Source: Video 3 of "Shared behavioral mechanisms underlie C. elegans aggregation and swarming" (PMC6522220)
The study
The authors film groups of C. elegans feeding on a thin bacterial lawn, track individual worms inside and outside clusters, and use agent-based simulations to ask which individual behaviours underlie group behaviour.

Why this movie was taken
It is one example event from a set of manually annotated cluster entries by npr-1 mutants, which are hyper-social. Forty young adults share a food patch. Most carry GFP in the pharynx only (shown cyan), so each appears as a small mark near the head and the rest of the body is not labelled. One to three worms instead carry RFP in body wall muscle (red), showing the whole body. The worm to follow is the red one at the bottom. Single view, both colours recorded simultaneously at 9 Hz with a 1.25x objective; the printed clock runs from 1454.89 to 1494.78 s. No scale bar. The inset plots that worm's midbody absolute speed (µm/s) against time from entry; time 0 is its head entering a cluster, and an open blue circle marks the current frame.

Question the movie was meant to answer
How does an individual worm move before, during and after entering a cluster, and does its speed change at any point relative to entry?

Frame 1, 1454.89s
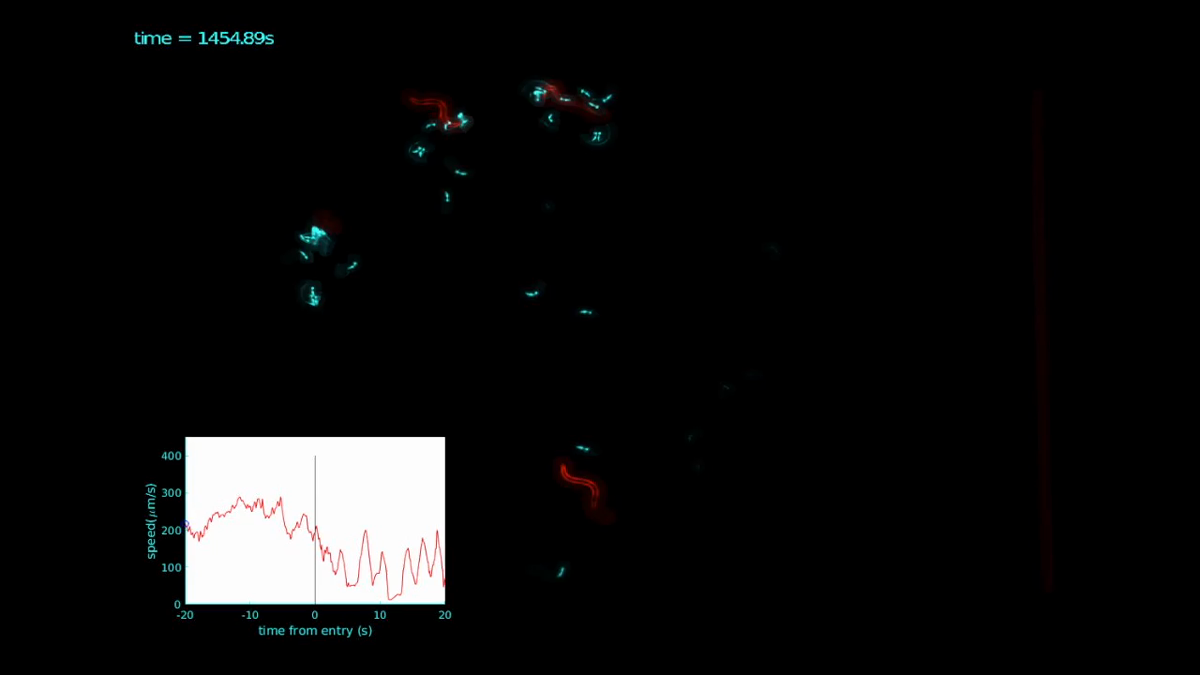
These are young adult *C. elegans* lacking working NPR-1, a neuropeptide receptor. In other work, its loss releases the RMG hub neurons from inhibition, so oxygen- and pheromone-sensing circuits drive worms to move fast on food and to gather. Each worm crawls by passing alternating dorsal and ventral contractions of body wall muscle along its length, while its pharynx pumps in bacteria. A cluster forms if worms arrive and then slow, reverse or turn back rather than leave. The movie tests when one worm's speed changes relative to its head entering a group.

The population is already partly aggregated: pharynges, and so heads, are packed into several tight groups in the far part of the patch, with two other RFP worms among or against them, while other worms are scattered singly. Cluster extent is underestimated because most bodies are unlabelled.

The tracked worm is still outside those groups, its paired muscle bands thrown into a crawling S-bend. It moves at about 210 µm/s, 20 s before entry, consistent with active roaming. A single GFP pharynx lies near one end of it, but which end is its head cannot be judged from one frame. Absolute speed also cannot separate forward crawling from reversal.

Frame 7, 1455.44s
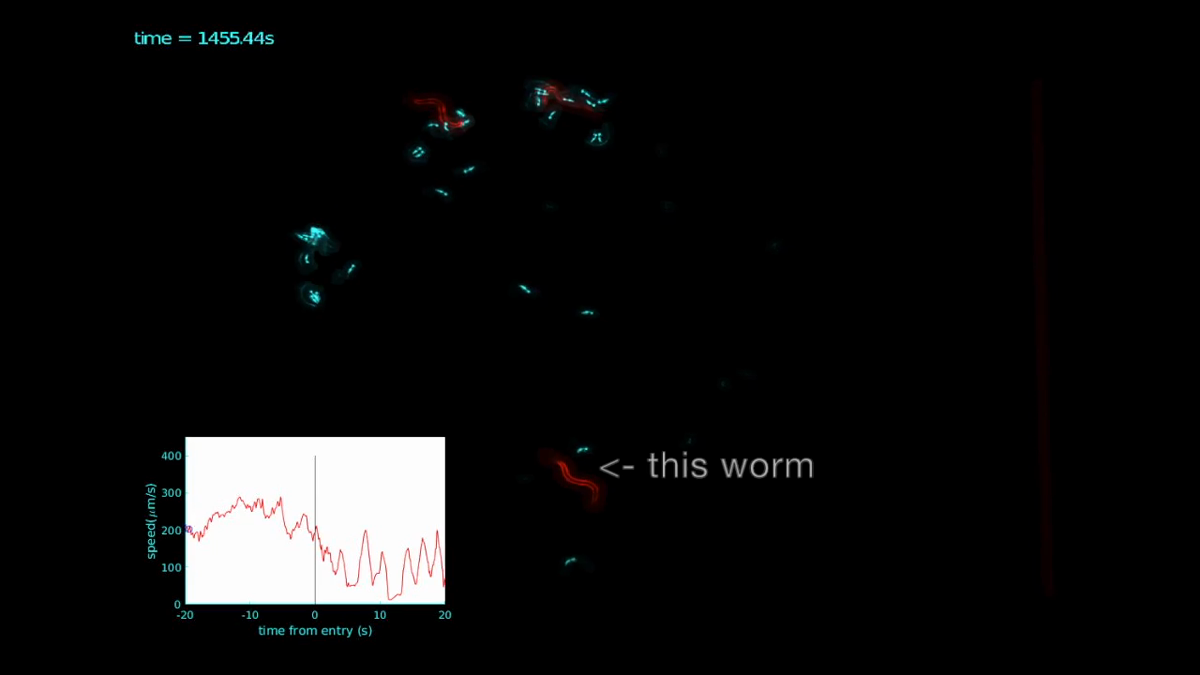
The tracked worm is still roaming and has about 19 s to go before entry. Its midbody speed holds near 200 µm/s, so over this half second it should travel only about a tenth of an adult body length. Its S-bend changes little, while the end facing the existing groups reaches outward and the opposite end draws in. This is what crawling looks like when each segment follows the bend ahead of it, with contraction waves running backward along the body as it moves forward. That leading end is therefore probably the head, though so short a shift does not exclude a reversal.

The neighbouring GFP pharynx barely moves, so its head is not following the tracked worm. Several solitary worms swing their heads instead: the pharynx beyond the tracked worm's rear end advances and turns sharply, as do two nearer the groups. Packed pharynges rearrange slightly while their groups stay in place, so clustered animals are still active. No worm visibly joins or leaves a group.

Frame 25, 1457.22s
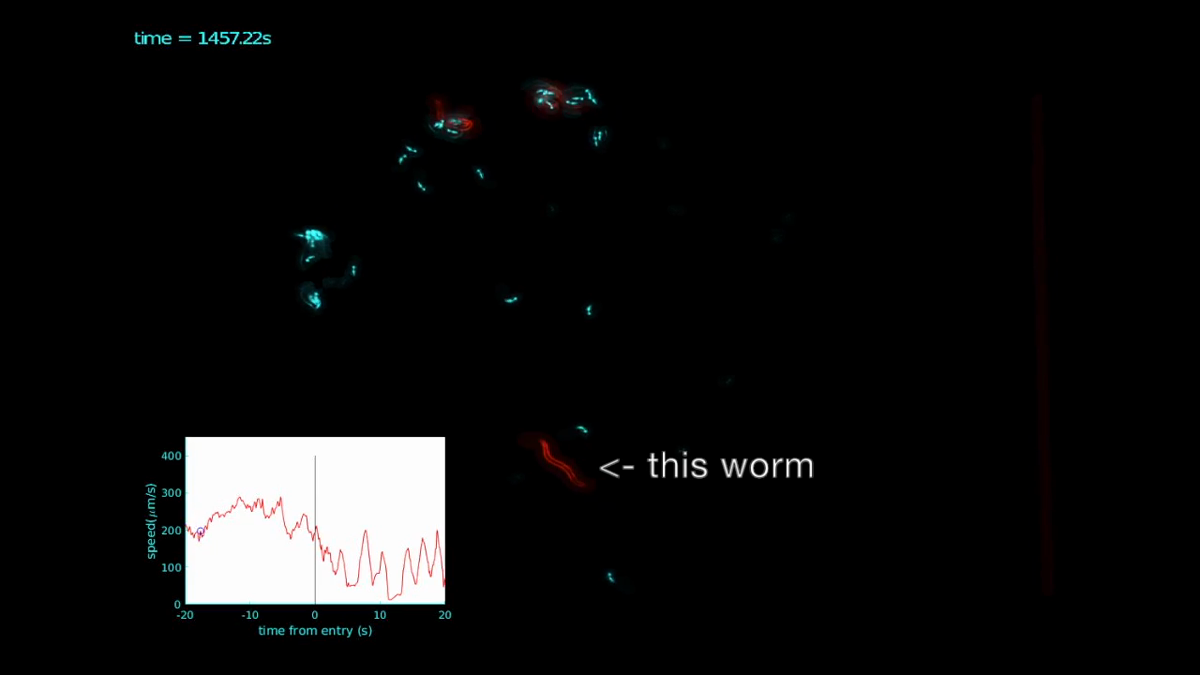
The tracked worm is still roaming, about 18 s before entry, and is probably crawling forward. Its body advances toward the groups by roughly a third of its length, as expected at about 200 µm/s. The leading end swings as it extends, and the hooked rear straightens as it is drawn along. Sustained progress the same way makes a reversal less likely. Midbody speed dips slightly, then recovers, so no slowing precedes entry yet.

The neighbouring GFP head, which the last note judged nearly still, now swings from side to side and advances roughly alongside; this need not mean following. The solitary head beyond the rear swings back and forth and moves faster in a different direction.

At one group, another RFP worm draws in its trailing body and curls around the pharynges. It probably entered head first and is turning inside, which would keep it there. The groups themselves stay in place.

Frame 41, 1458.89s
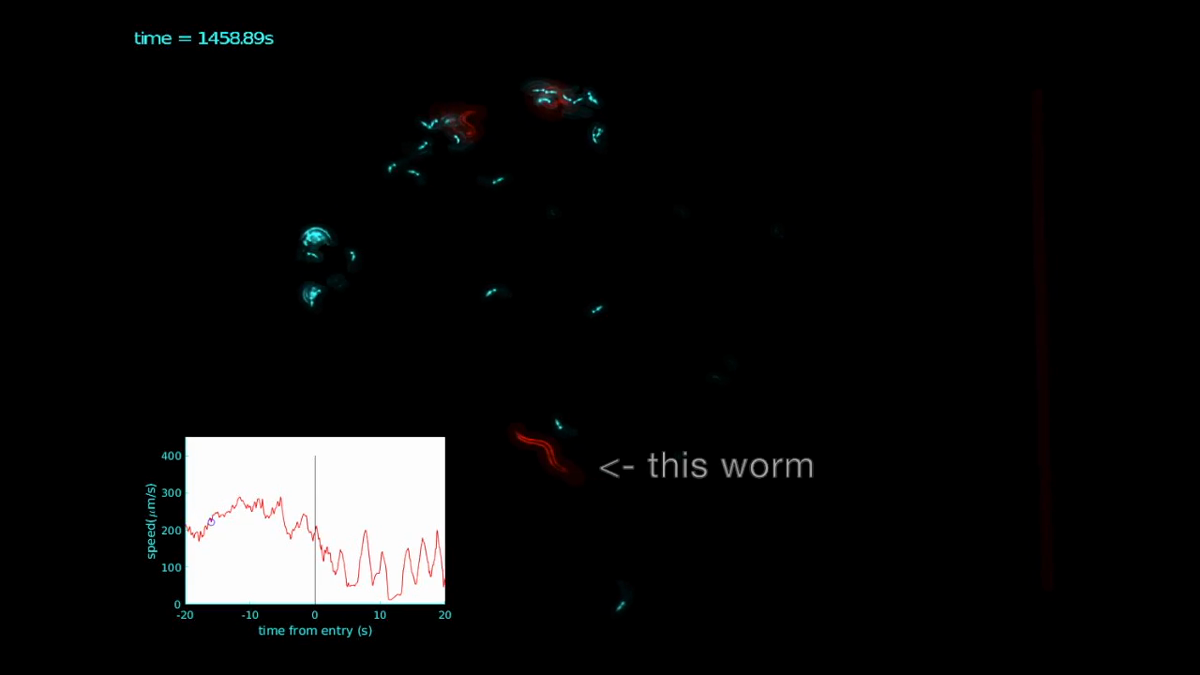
The tracked worm is accelerating toward the groups rather than slowing, with about 16 s left before entry. Its midbody speed rises from roughly 195 to 225 µm/s while its body slides forward by about a third of its length. The leading end sweeps to one side and the bend behind it deepens farther back along the body, the pattern expected of forward crawling. In other work, B-type motor neurons sense bending ahead and pass it rearward; a faster wave probably produces this small gain.

The neighbouring GFP head travels the same way, still swinging, beside the tracked worm's midbody. The solitary head beyond the rear veers away, so roaming is not one coordinated drift.

The curled RFP worm now opens into a looser bend, and the pharynges around it spread apart. This weakens my suggestion that curling would hold it there. Pharynges in the other groups rearrange without those groups dispersing.

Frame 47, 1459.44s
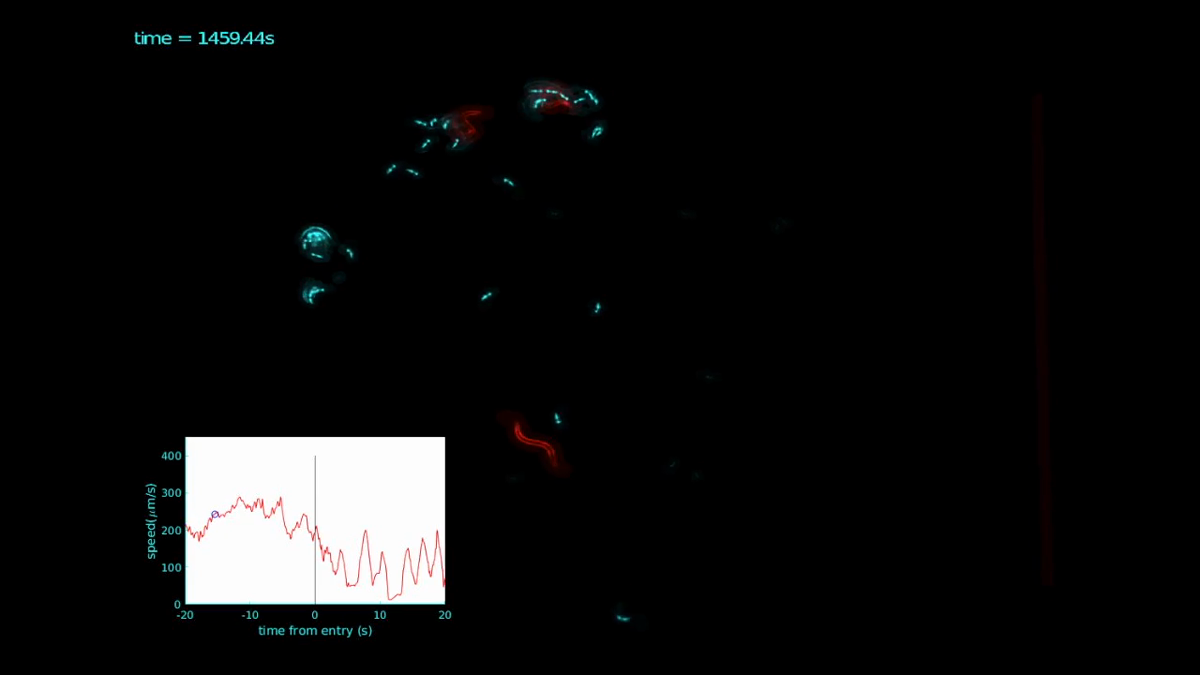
The tracked worm keeps accelerating about 15.4 s before entry, its midbody speed rising from about 225 to 245 µm/s. Its leading end, which had swept to one side, bends back toward the groups while the rear is drawn along behind. This fits the next head swing starting a new body wave, and again favours forward crawling. In other work, head motor neurons such as SMD and RMD shape these swings. The gain is about as large as the trace's short-term fluctuations, and with the groups still several body lengths away, it probably reflects roaming rather than contact with a cluster.

The neighbouring GFP head advances only slightly beside it. The solitary head beyond the rear turns sharply, and another near the groups reorients while moving, so each worm steers independently.

Within the groups, the RFP worm that had loosened now appears more sharply bent again, so its posture is fluctuating without leaving. In the GFP-only group, the heads keep the arc they already formed and only an edge pharynx and one below the pack shift slightly. Over half a second the pack's layout is therefore nearly stable, even though its members stay close enough to jostle.

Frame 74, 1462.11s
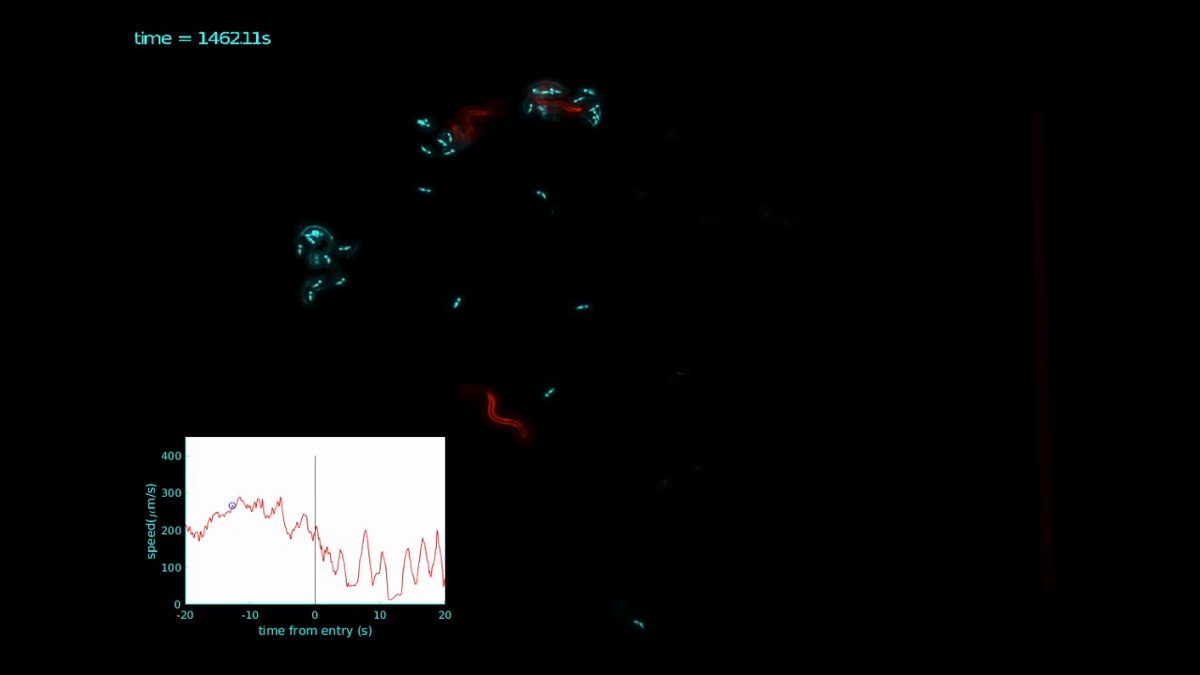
The tracked worm completes about one crawling cycle and gains a little more speed, 12.7 s before entry. Its head swings to one side, then back, while the bends behind travel rearward, leaving a similar S-shape roughly two-thirds of a body length farther on. About 2.5 s per cycle implies an undulation near 0.4 Hz, with little visible slip. Midbody speed dips slightly mid-cycle, then rises to about 265 µm/s. Since no group touches it yet, this is probably continued fast roaming on food, as expected of npr-1 animals. It outpaces the neighbouring GFP head, which swings at a similar rhythm but covers less ground, so the two are not moving as a unit.

Of two solitary heads near one RFP-containing group, one turns in and settles at its edge while the other moves off: a probable joining by an individual turn. At the farthest group, an outlying pair of pharynges closes on the rest as the RFP worm there straightens toward them. In the two GFP groups, heads push outward and narrow the gap between them.

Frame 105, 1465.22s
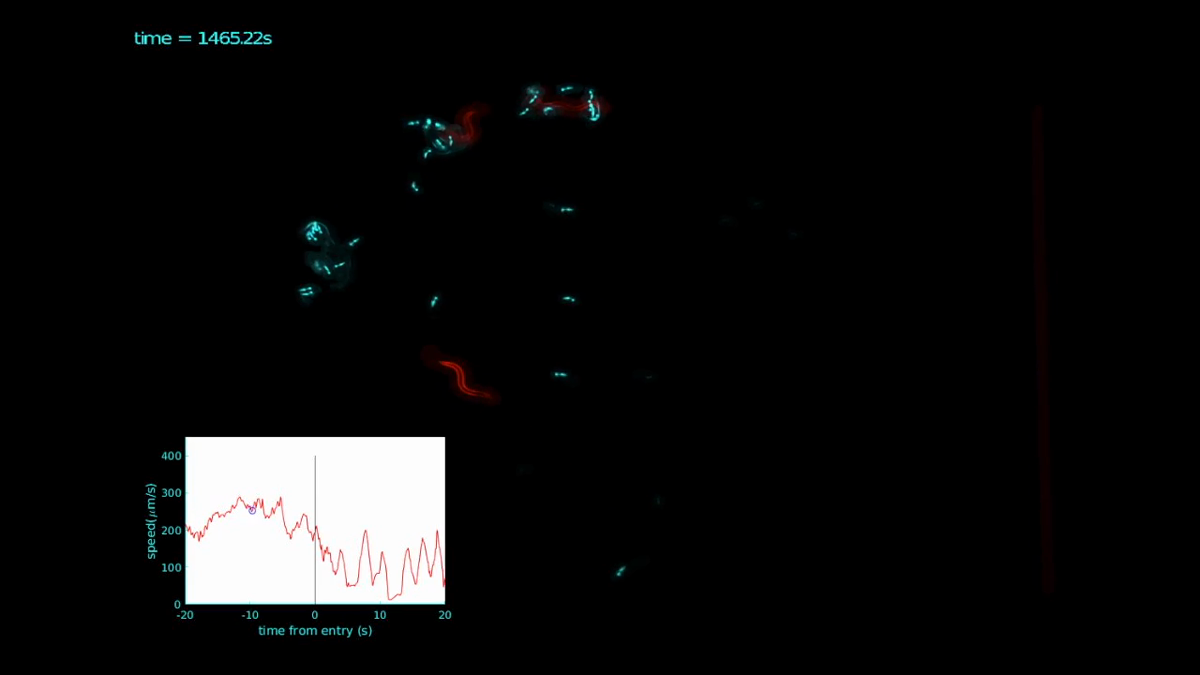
The tracked worm's acceleration has levelled off into fast cruising, with 9.6 s left before entry. Midbody speed climbs to about 290 µm/s, then eases to roughly 255, a dip no larger than earlier fluctuations and so not yet slowing for a group. The head swings from side to side and back in about 2.5 s while the body advances most of its length. That repeats the earlier rhythm, so the motor pattern is steady and forward, aimed at the GFP groups. They are still more than a body length from its head, making physical contact an unlikely cause of the dip.

The neighbouring GFP head first advances alongside, then veers away, further evidence against following. The most distant solitary worm covers similar ground in the same general direction, so fast roaming is not peculiar to the tracked animal.

Clustered heads keep shuffling: in the GFP groups some pack closely while others move between the groups, and beside the straight RFP worm several line up near one end. Contact thus persists without immobility.

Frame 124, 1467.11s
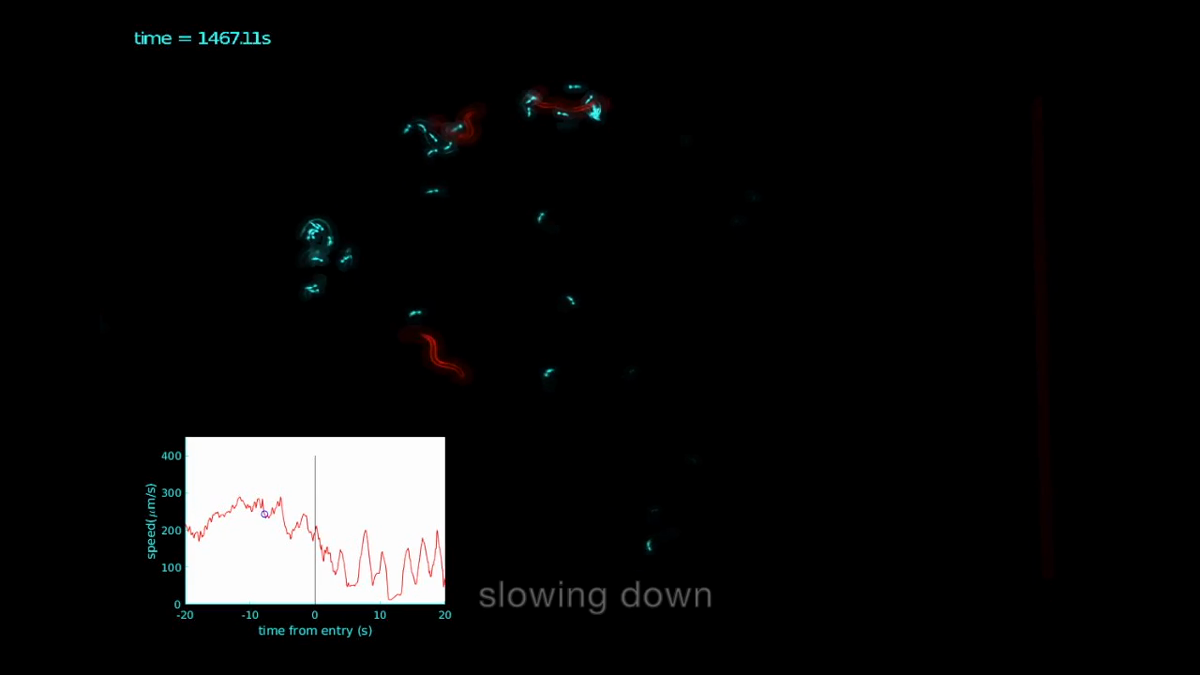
The tracked worm is still in fast forward crawling 7.8 s before entry, and a sustained slowdown is not yet established. Midbody speed climbs to about 285 µm/s, then falls to roughly 245. The authors' "slowing down" label appears with this dip, but the fall of about 40 µm/s is barely larger than the drop of about 35 seen two seconds earlier in open cruising. The head bends toward the groups and then swings back sideways, while the body follows for a bit under half its length, so the rearward wave is still driving it.

A solitary GFP head ahead turns across its path, roughly halving the gap to the tracked worm's head. Because that animal's body is unlabelled, a touch or a local chemical or oxygen cue could contribute to the dip, though normal step-to-step variation is as likely. The nearest group heads are still about one and a half body lengths away.

In the nearest group, an outlying head draws closer to the others. Beside the bent RFP worm, pharynges spread into a looser chain, so clustering remains fluid.

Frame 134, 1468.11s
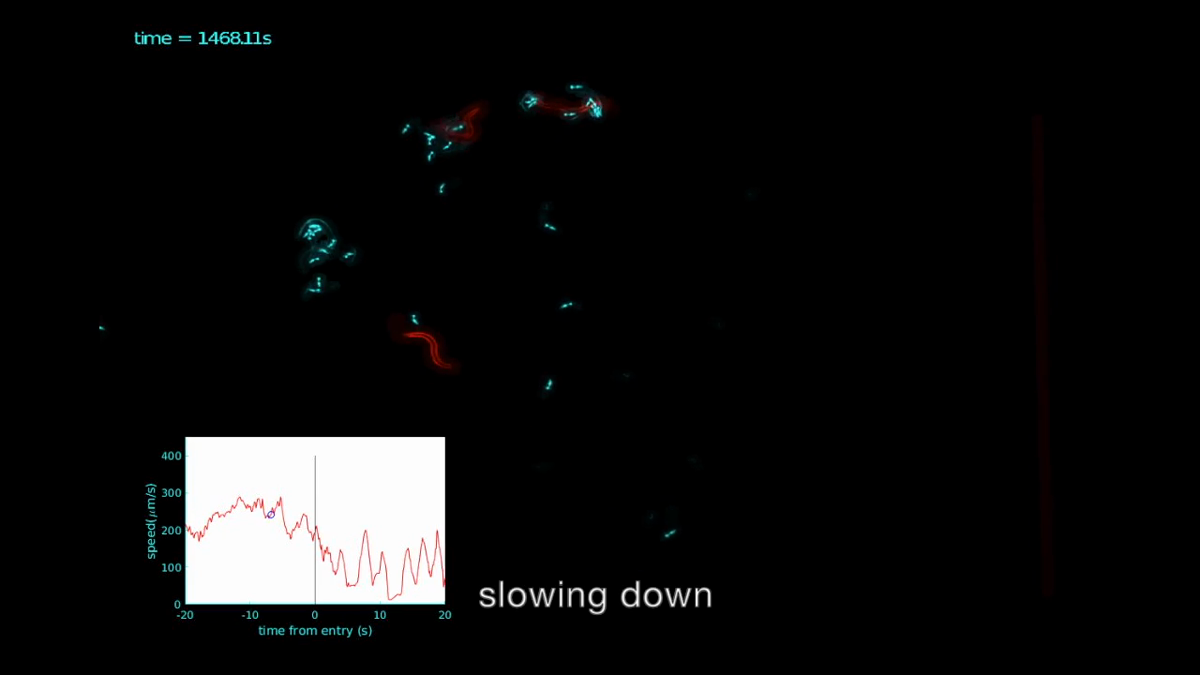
The tracked worm is still crawling forward at speed 6.7 s before entry. The dip in the last note bottoms near 235 µm/s and recovers to about 240, so it looks like a ripple within cruising rather than the start of a sustained slowdown. Its body advances about a fifth of its length, and its head end swings round toward the groups while the bends behind follow the same path. The forward wave therefore continues without a pause or reversal.

The GFP head ahead turns through roughly a right angle to face the tracked worm's anterior and stays close while the worm slides past. This brings them near enough for touch or chemical exchange, but contact cannot be resolved. If they did meet, the encounter has not stopped the worm, so meeting one animal need not trigger the slowing associated with a cluster.

In the nearest group, the heads between the upper and lower packs reorient and keep the gap small. Beside the bent RFP worm, the loose chain of pharynges gathers again and a nearby solitary head turns, without a clear joining.

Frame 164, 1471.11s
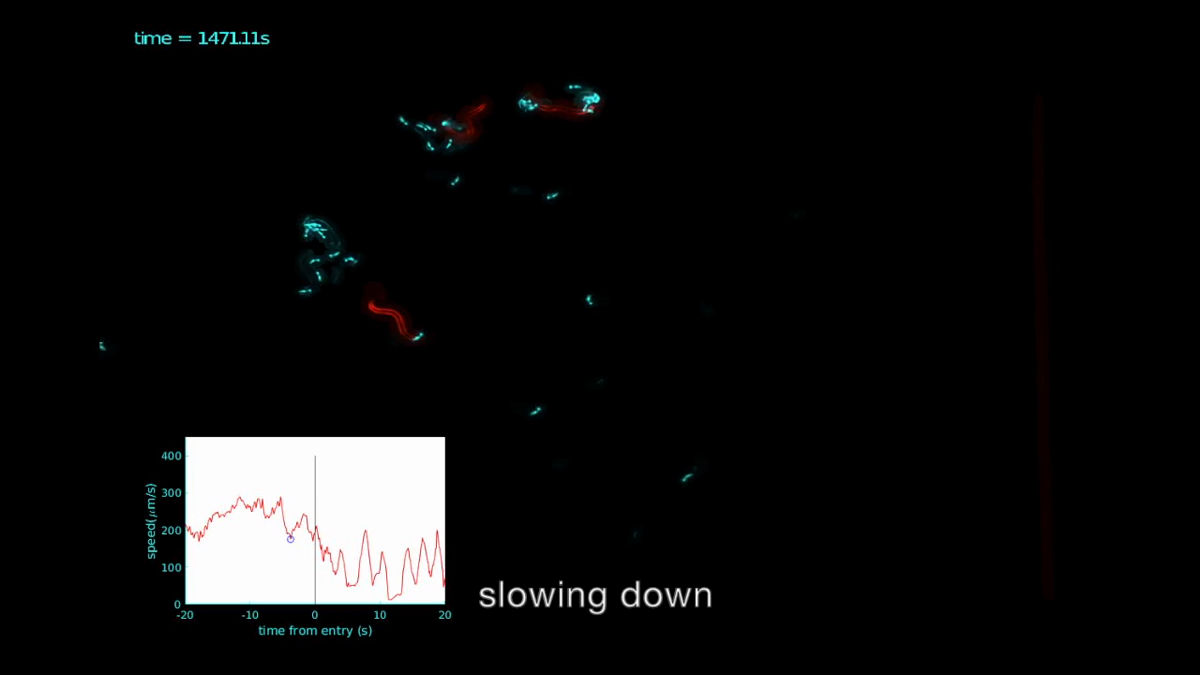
The tracked worm now slows markedly while still outside the groups. Its midbody speed first rises to about 290 µm/s, then falls to roughly 175 in about 1.5 s, the largest drop so far, ending 3.7 s before head entry. The worm neither stops nor reverses. Its head swings toward the groups, sideways and back, and the body follows, so the forward wave persists while driving less progress.

As the drop begins, its head is about one body length from the nearest GFP pharynx in the group; as it ends, about two-thirds of one. Unlabelled bodies may lie closer, so chemical, oxygen or touch cues could be acting before annotated entry, but visible heads give no sign of contact with the group.

The GFP head that faced its anterior meanwhile overlaps its midbody just as the drop starts, then ends beside its tail as the two worms pass. My suggestion that this meeting did not trigger slowing is now weaker: contact or drag may contribute. Nearby groups keep reshuffling without dispersing.

